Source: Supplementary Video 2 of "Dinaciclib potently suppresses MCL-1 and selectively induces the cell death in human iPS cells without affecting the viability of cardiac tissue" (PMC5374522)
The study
The authors treat human induced pluripotent stem (iPS) cells, and cardiac cells derived from them, with dinaciclib, an inhibitor of cyclin-dependent kinases (CDK1, 2, 5 and 9). They ask how each cell type responds, with a view to preparing cardiac tissue for regenerative medicine.

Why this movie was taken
It shows human iPS-derived cardiac cells in a culture dish after 24 h with 50 nM dinaciclib; a companion movie shows cells given the solvent DMSO instead. The paper is inconsistent on whether these cells were puromycin-purified cardiomyocytes (about 30 days after the start of differentiation) or a non-purified mix of cardiomyocytes and fibroblasts (23-25 days). Single panel, apparently transmitted light with no fluorescent marker; the pinkish colour is not a reporter. Original magnification x10. 31 frames; the frame interval is not given, and there is no printed clock or scale bar.

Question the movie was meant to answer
What is the state of the cell layer after this treatment, and is there any contractile movement in it; if so, where and with what timing?

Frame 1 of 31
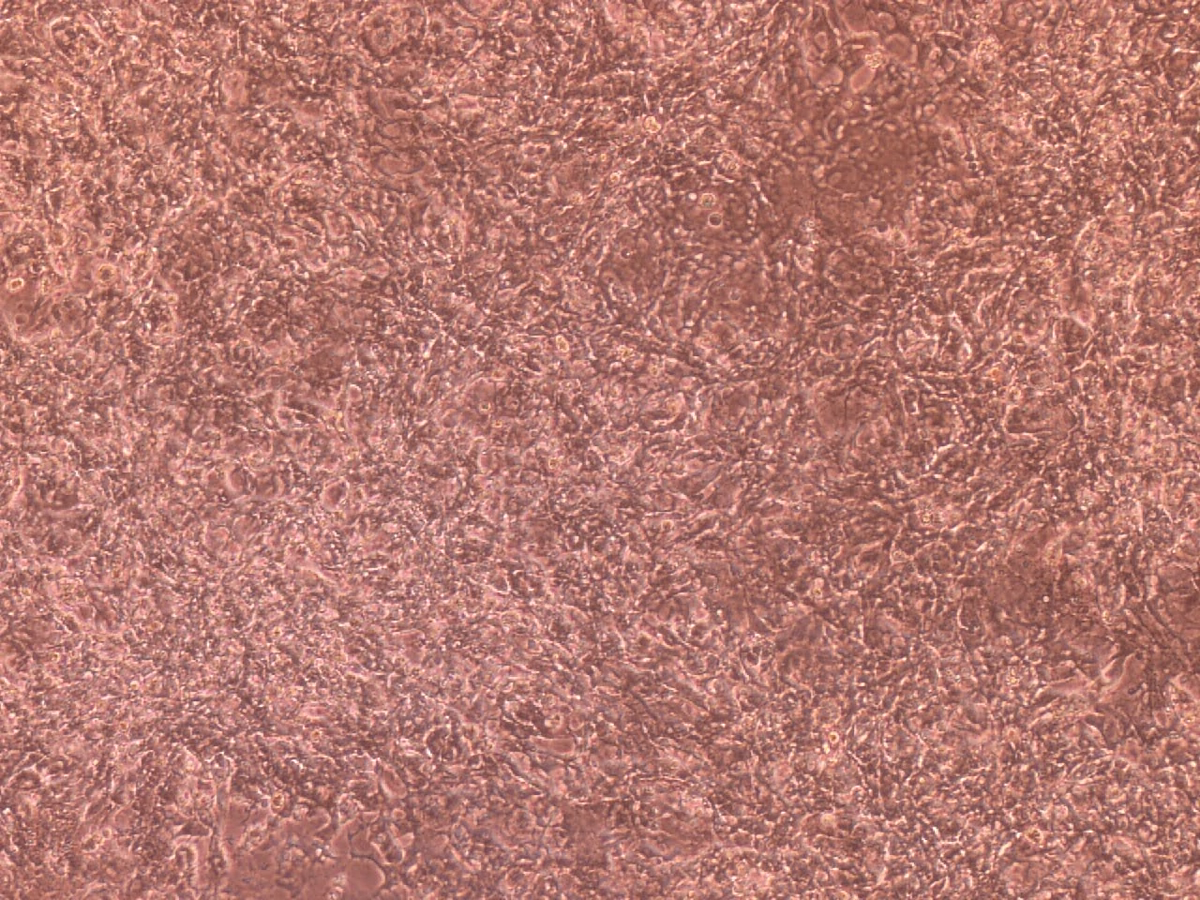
Human iPS-derived cardiac cells form a crowded sheet that is still attached after 24 h in 50 nM dinaciclib. Such cultures usually beat on their own: pacemaker-like cells depolarise, current spreads through gap junctions, and calcium entry triggers calcium release from the sarcoplasmic reticulum, so sarcomeres shorten and pull on their neighbours. Any fibroblasts would add matrix and be tugged passively; without a marker, I cannot tell the cell types apart here.

Dinaciclib blocks the cell-cycle kinases CDK1 and CDK2, and also CDK9, which RNA polymerase II needs for productive elongation. In other cells, CDK9 loss depletes short-lived survival proteins such as MCL-1 and can trigger apoptosis. Cardiomyocytes divide little, so they are probably less exposed to the cell-cycle block, but they still need transcription. The movie therefore tests whether the layer survives and still contracts.

The sheet is almost continuous, with densely packed, refractile cell borders, locally aligned elongated cells, and a few smoother patches where cells are probably flatter or sparser. Scattered round, bright bodies may be dying cells or debris, but the layer shows no wholesale rounding or detachment. One still cannot reveal beating, and without a pre-treatment view, partial cell loss cannot be excluded.

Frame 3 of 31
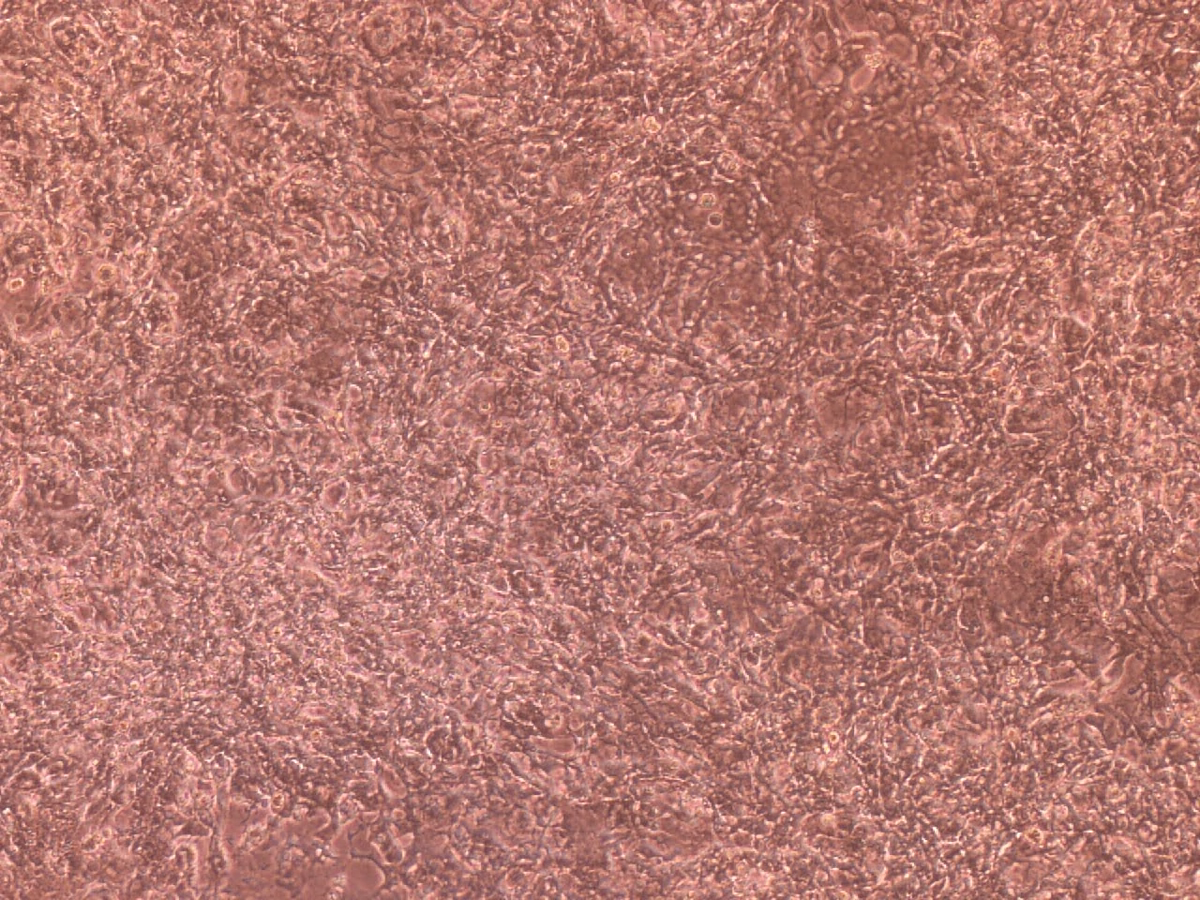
The cardiac sheet shows no resolvable contraction over these three frames. The rounded cells or bodies in the central area, the ridges of aligned cells beside them and the creased smooth patch all keep their positions relative to one another. A shortening group of cardiomyocytes would be expected to draw its neighbours inward and then release them, and I see no such local convergence and recoil; the slight change in fine texture looks like image softening rather than cell movement.

The layer is therefore probably relaxed, with cytosolic calcium low and cross-bridge cycling minimal. This could simply be the diastolic pause between spontaneous beats, so it is not evidence that dinaciclib has stopped contraction. Because the frame interval is unknown, I cannot say how long the pause lasts. The cells also stay attached, with no new rounding or detachment, though this stretch is probably too short to judge survival.

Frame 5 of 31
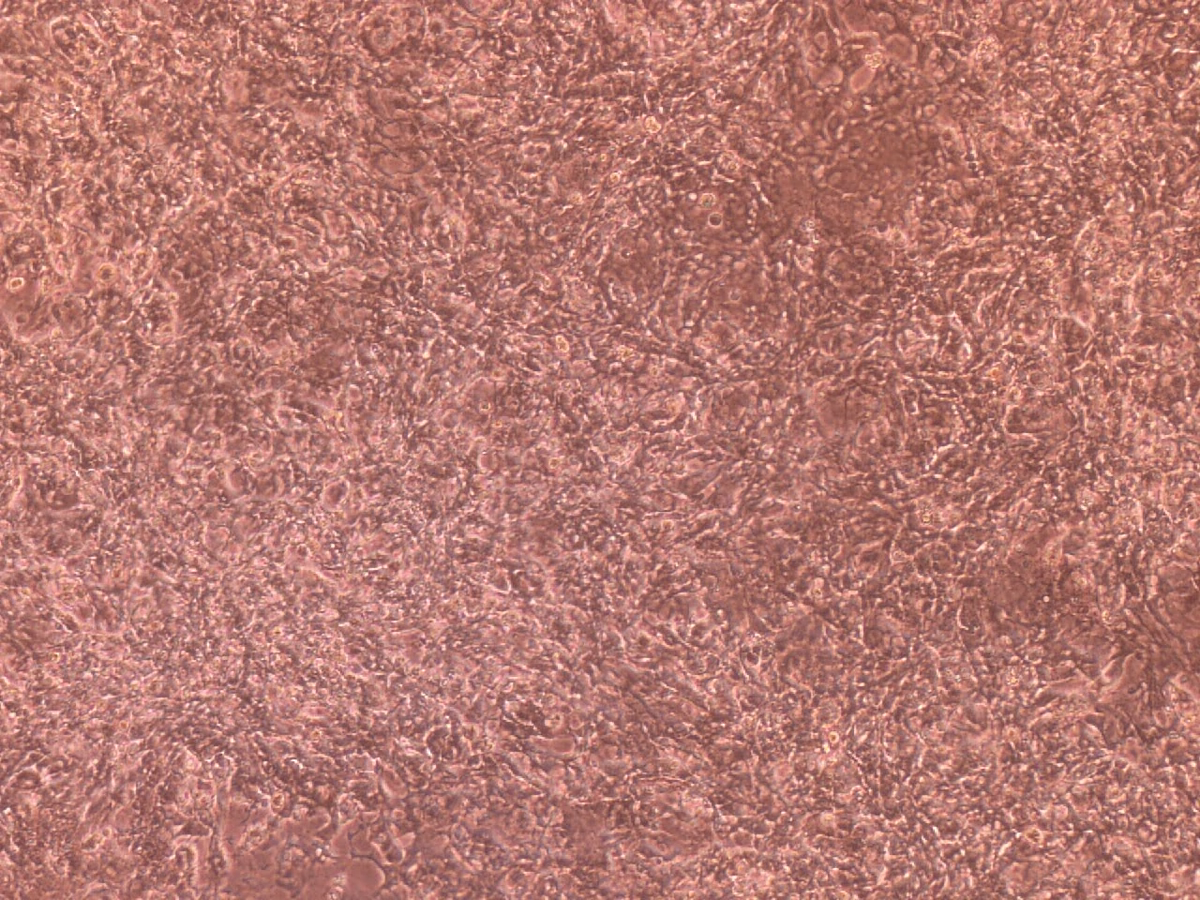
The cardiac sheet probably begins to contract at frame 5. Frame 4 is still, but in frame 5 cell borders over much of the layer shift slightly and coherently. The shift is largest among the packed cells around the ring-shaped body, with smaller moves near the centre of the field, while the paired rounded bodies, the large smooth patch and the creased patch barely move. The latest frame is also a little softer, as expected if cells started moving while it was being exposed.

Shifts in which neighbours move together while other parts of the layer stay put fit muscle pulling better than a bump to the dish, which would carry everything equally. The likely cause is a spontaneous action potential: calcium enters, the sarcoplasmic reticulum releases more, and the first cross-bridges shorten the sarcomeres. The pale elongated cells at the far margin have moved less so far, perhaps because they are activated slightly later. The move is small, so this is an onset rather than a full twitch. The cells remain attached.

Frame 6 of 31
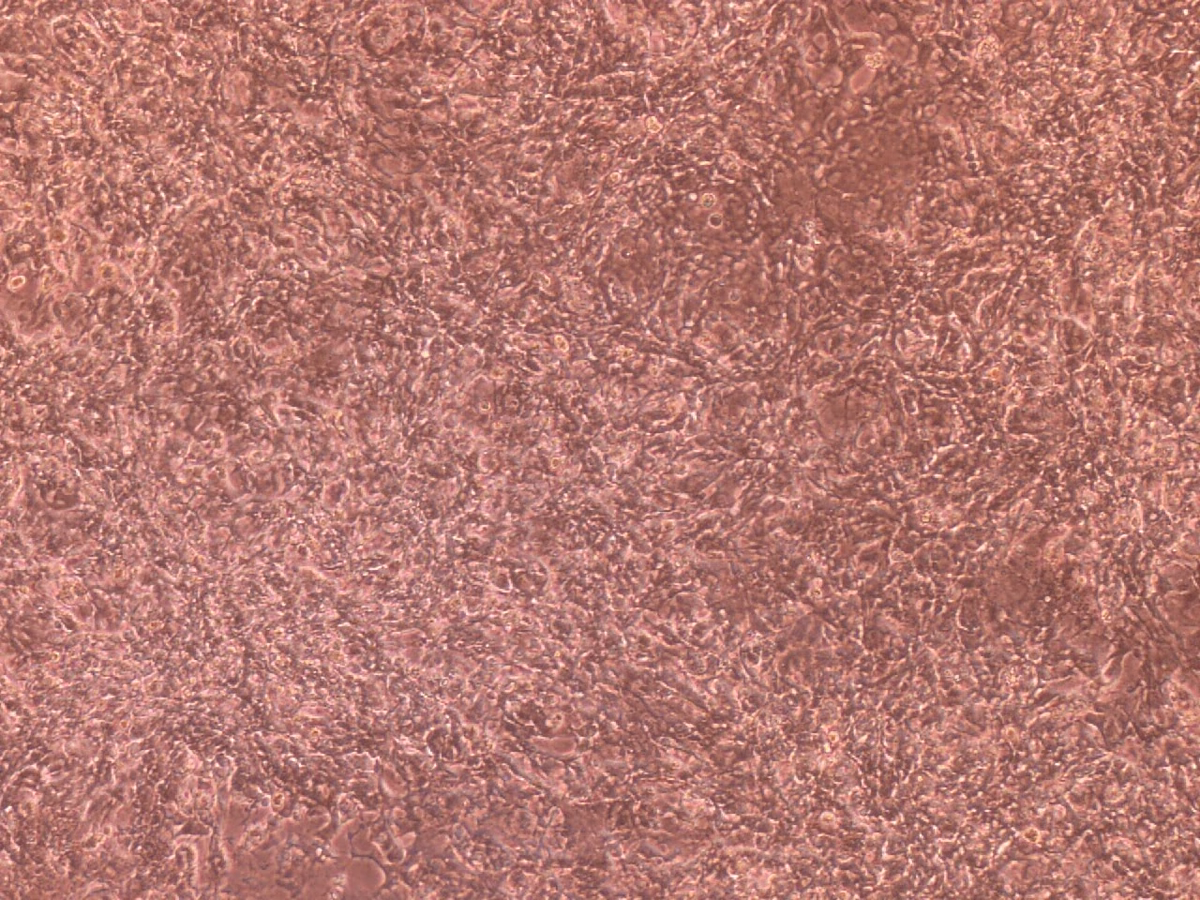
The cardiac sheet is contracting. More than half of the layer has shifted from its resting position, by up to about a third of the length of the small oval body, and the shifts are not uniform. The oval and ring-shaped bodies and the packed cells around them are drawn obliquely into the sheet, the pale elongated cells at the opposite margin are drawn inward the other way, and the paired rounded bodies near the centre hardly move. Opposed movement across the field rules out simple displacement of the dish, and focus or compression would not give such ordered convergence.

Sarcomeres are therefore shortening in many cells at once, which requires calcium release and cross-bridge cycling. All moving regions are engaged within the same frame, so excitation probably reaches them through gap junctions faster than the frames can resolve. In other iPS-derived sheets, spontaneous excitation crosses the layer and contraction starts at several sites (PMC7511828), which would fit this patchwork. Quiet spots may hold weaker or passive cells, or lie where opposing pulls balance. Cells in this culture still couple excitation to contraction after 24 h in dinaciclib.

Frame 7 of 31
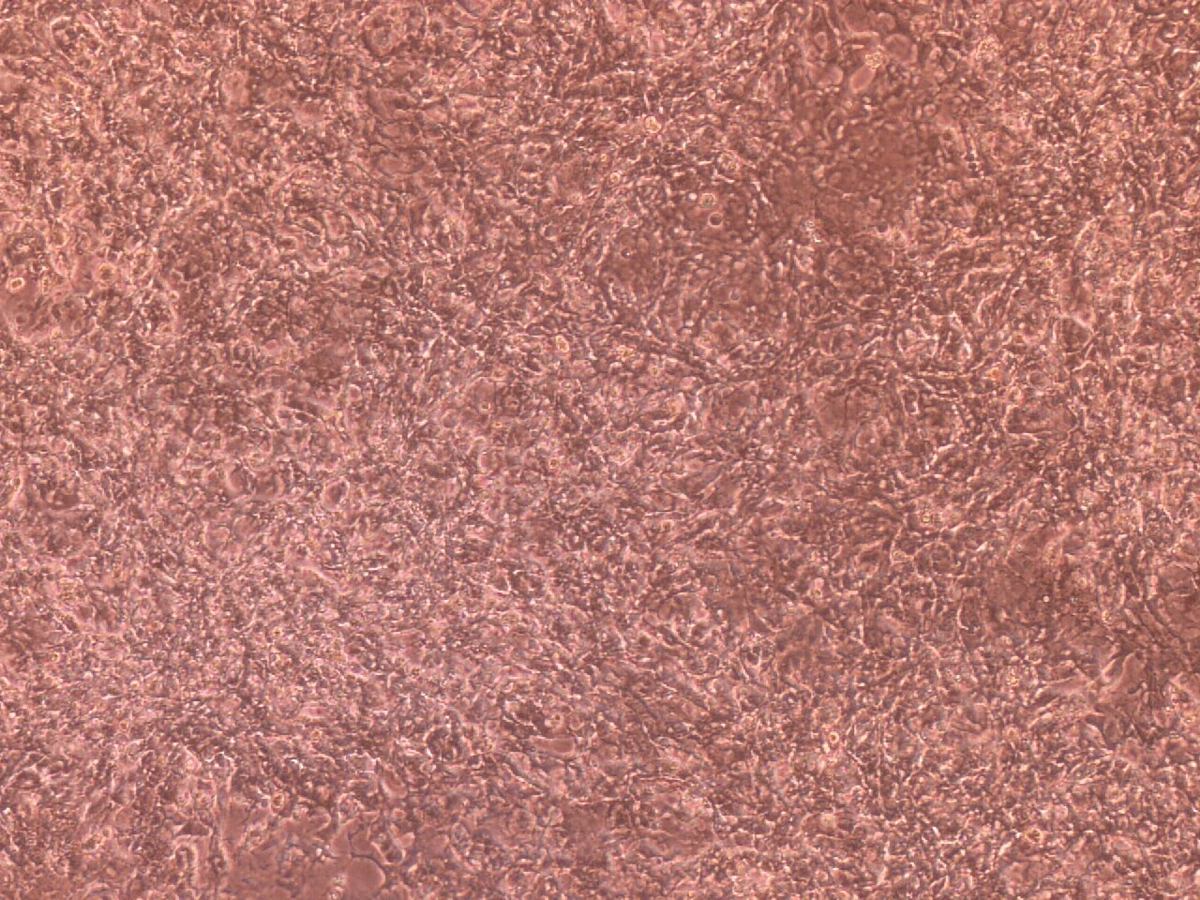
The cardiac sheet has relaxed. The ring-shaped body, the packed cells around it and the elongated cells at the margin have all returned to their resting positions, with almost no displacement left, and the borders that were redrawn one frame ago have their earlier outlines back. Contraction followed by this recoil completes one beat, visible over about two frames.

For the layer to recover this far within a single frame interval, most cells must have lowered cytosolic calcium together. SERCA pumping it into the sarcoplasmic reticulum and the sodium-calcium exchanger removing it from the cell are the likely routes, letting cross-bridges detach while stretched neighbours, matrix and attachments pull the cells back to length. Nothing here reports calcium directly.

The recoil shows that the layer is elastic and still anchored: cells returned to the same places, with no slippage, detachment or new rounding. One beat gives no rhythm, and its duration in seconds needs the frame interval.

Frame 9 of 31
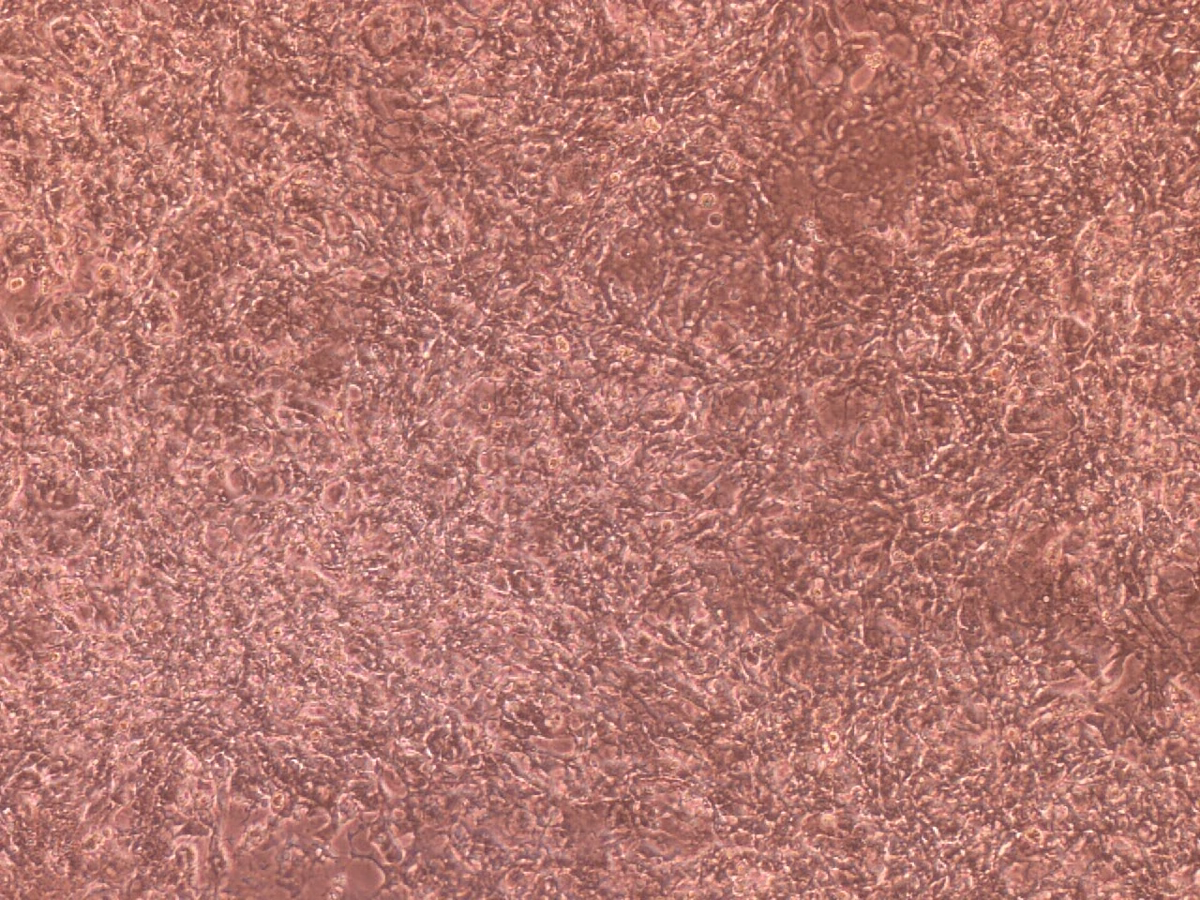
The cardiac sheet rests between beats. After the contraction at frame 6 and the recoil at frame 7, the ring-shaped body, the packed cells around it and the elongated cells at the margin hold their places through frames 8 and 9, with no remaining shift that could be residual shortening.

Cytosolic calcium is probably low and cross-bridges largely detached, while any pacemaker-like cells drift toward threshold. The pause says nothing against excitability, since the layer has just contracted and relaxed. It shows that relaxation was complete rather than leaving the cells in sustained contracture, which calcium overload could produce.

The length of the pause cannot be put in seconds. In one study, single iPS-derived cardiomyocytes beat about 12 to 66 times a minute (PMC3984432), so pauses from well under a second to several seconds would be ordinary. The cells remain attached, with no new rounding.

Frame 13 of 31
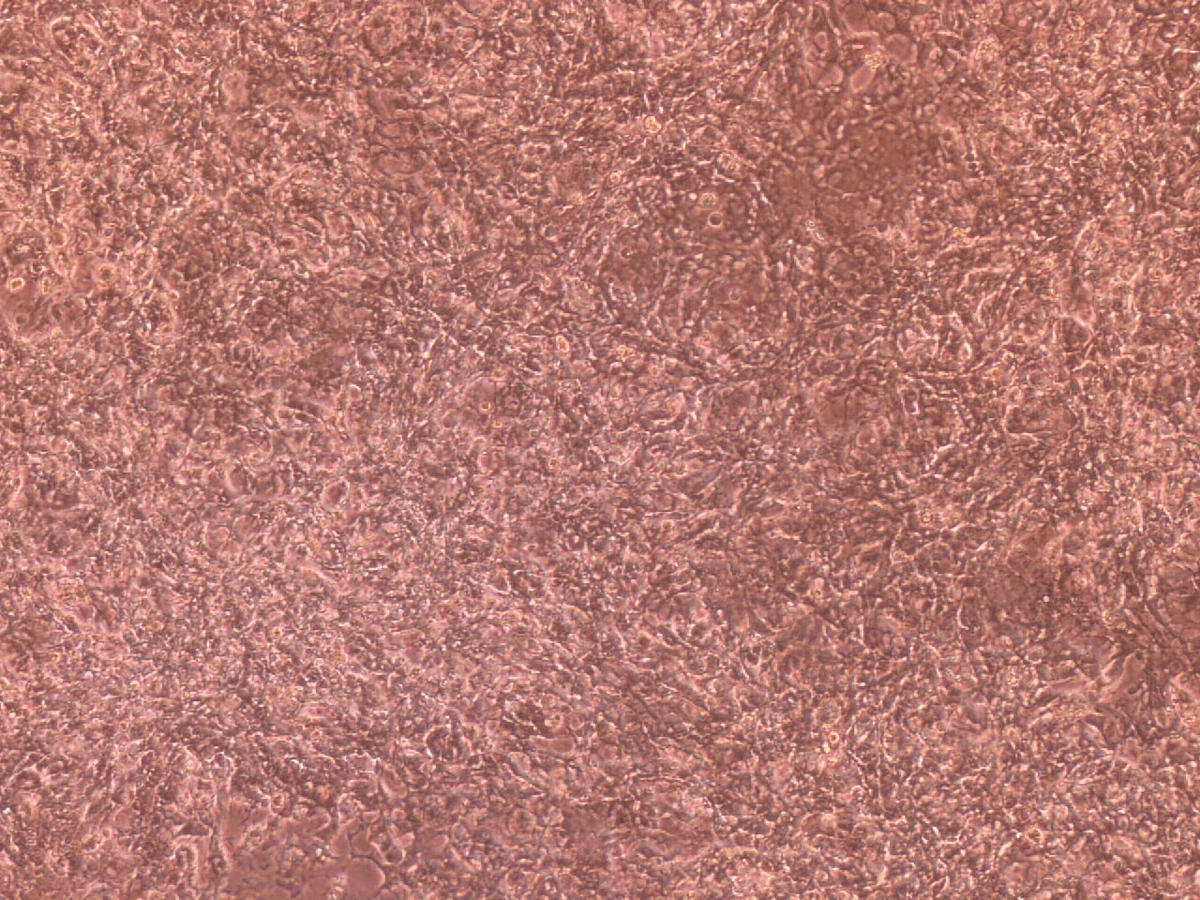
The cardiac sheet stays in diastole. Across these four further frames the bodies and cell groups that moved during the beat at frame 6, including the ring-shaped body, the packed cells beside it and the elongated cells at the margin, keep their resting positions throughout. Small changes in border contrast carry no displacement.

No part of the layer twitches on its own during the pause. That matters because poorly coupled cultures can hold several independent pacemakers, and local beats would then interrupt the quiet. Here the moving regions rest together just as they contracted together, which fits one dominant pacemaker driving a coupled layer, although that pacemaker may lie outside the field.

The sheet has now been relaxed for much longer than the beat lasted. Sarcoplasmic reticulum stores would have time to refill in such a pause, but this is inference. The cells remain attached, with no new rounding.

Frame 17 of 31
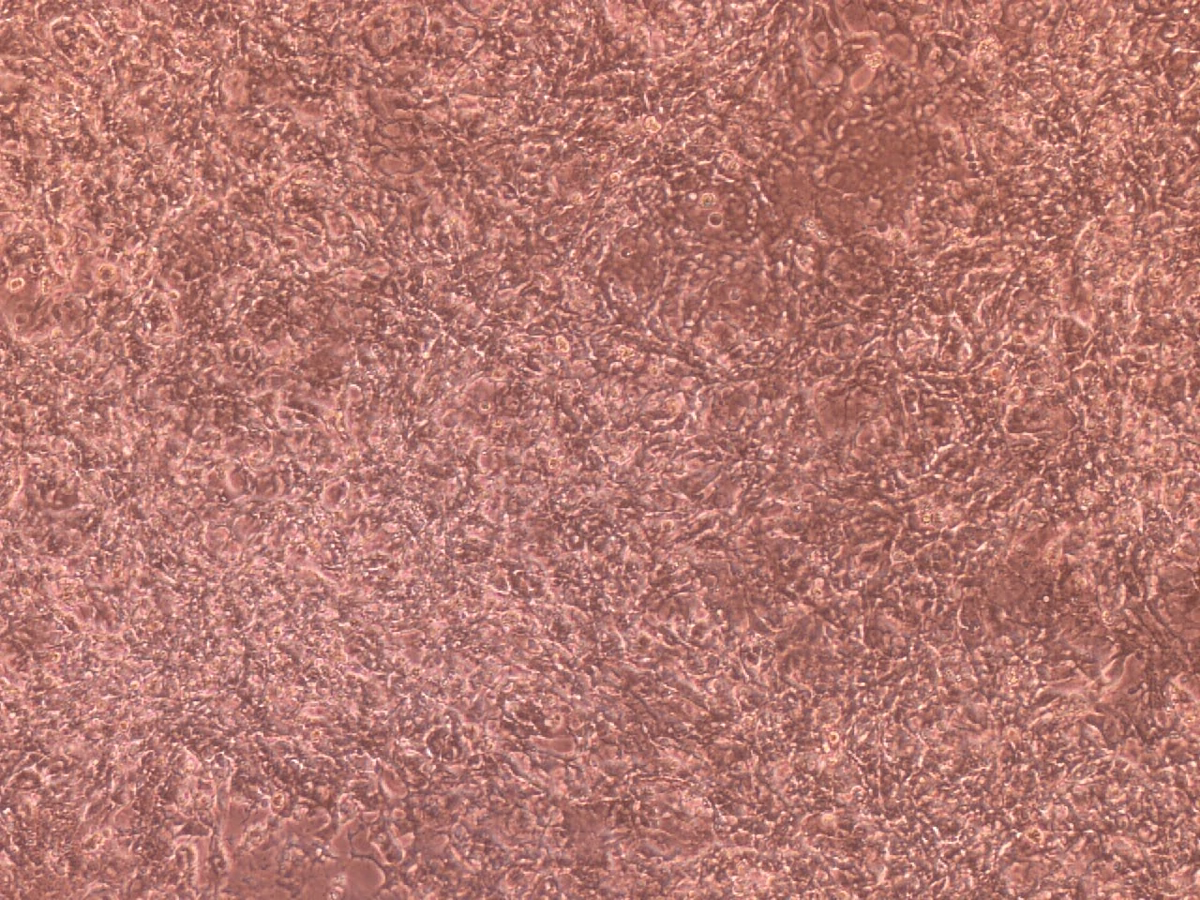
The cardiac sheet is still in diastole, with no contraction through these four frames. The ring-shaped cell, the smooth elongated cell and the bodies among the clustered borders stay in place, as do the elongated cells at the margin that moved strongly in the first beat. A slight change in border texture at frame 16 comes without any displacement, so it is not a twitch.

The resting phase now covers about ten frames after a beat seen over roughly two, so the layer spends most of its time relaxed. A long rest beside a short twitch fits slow spontaneous firing: pacemaker-like cells depolarise gradually, while each contraction ends as soon as calcium is cleared.

The pause is not evidence of a dinaciclib effect. If CDK9 inhibition had lowered short-lived ion-channel or calcium-handling proteins, the rate might change, but one field cannot test that. The cells remain attached, with no new rounding.

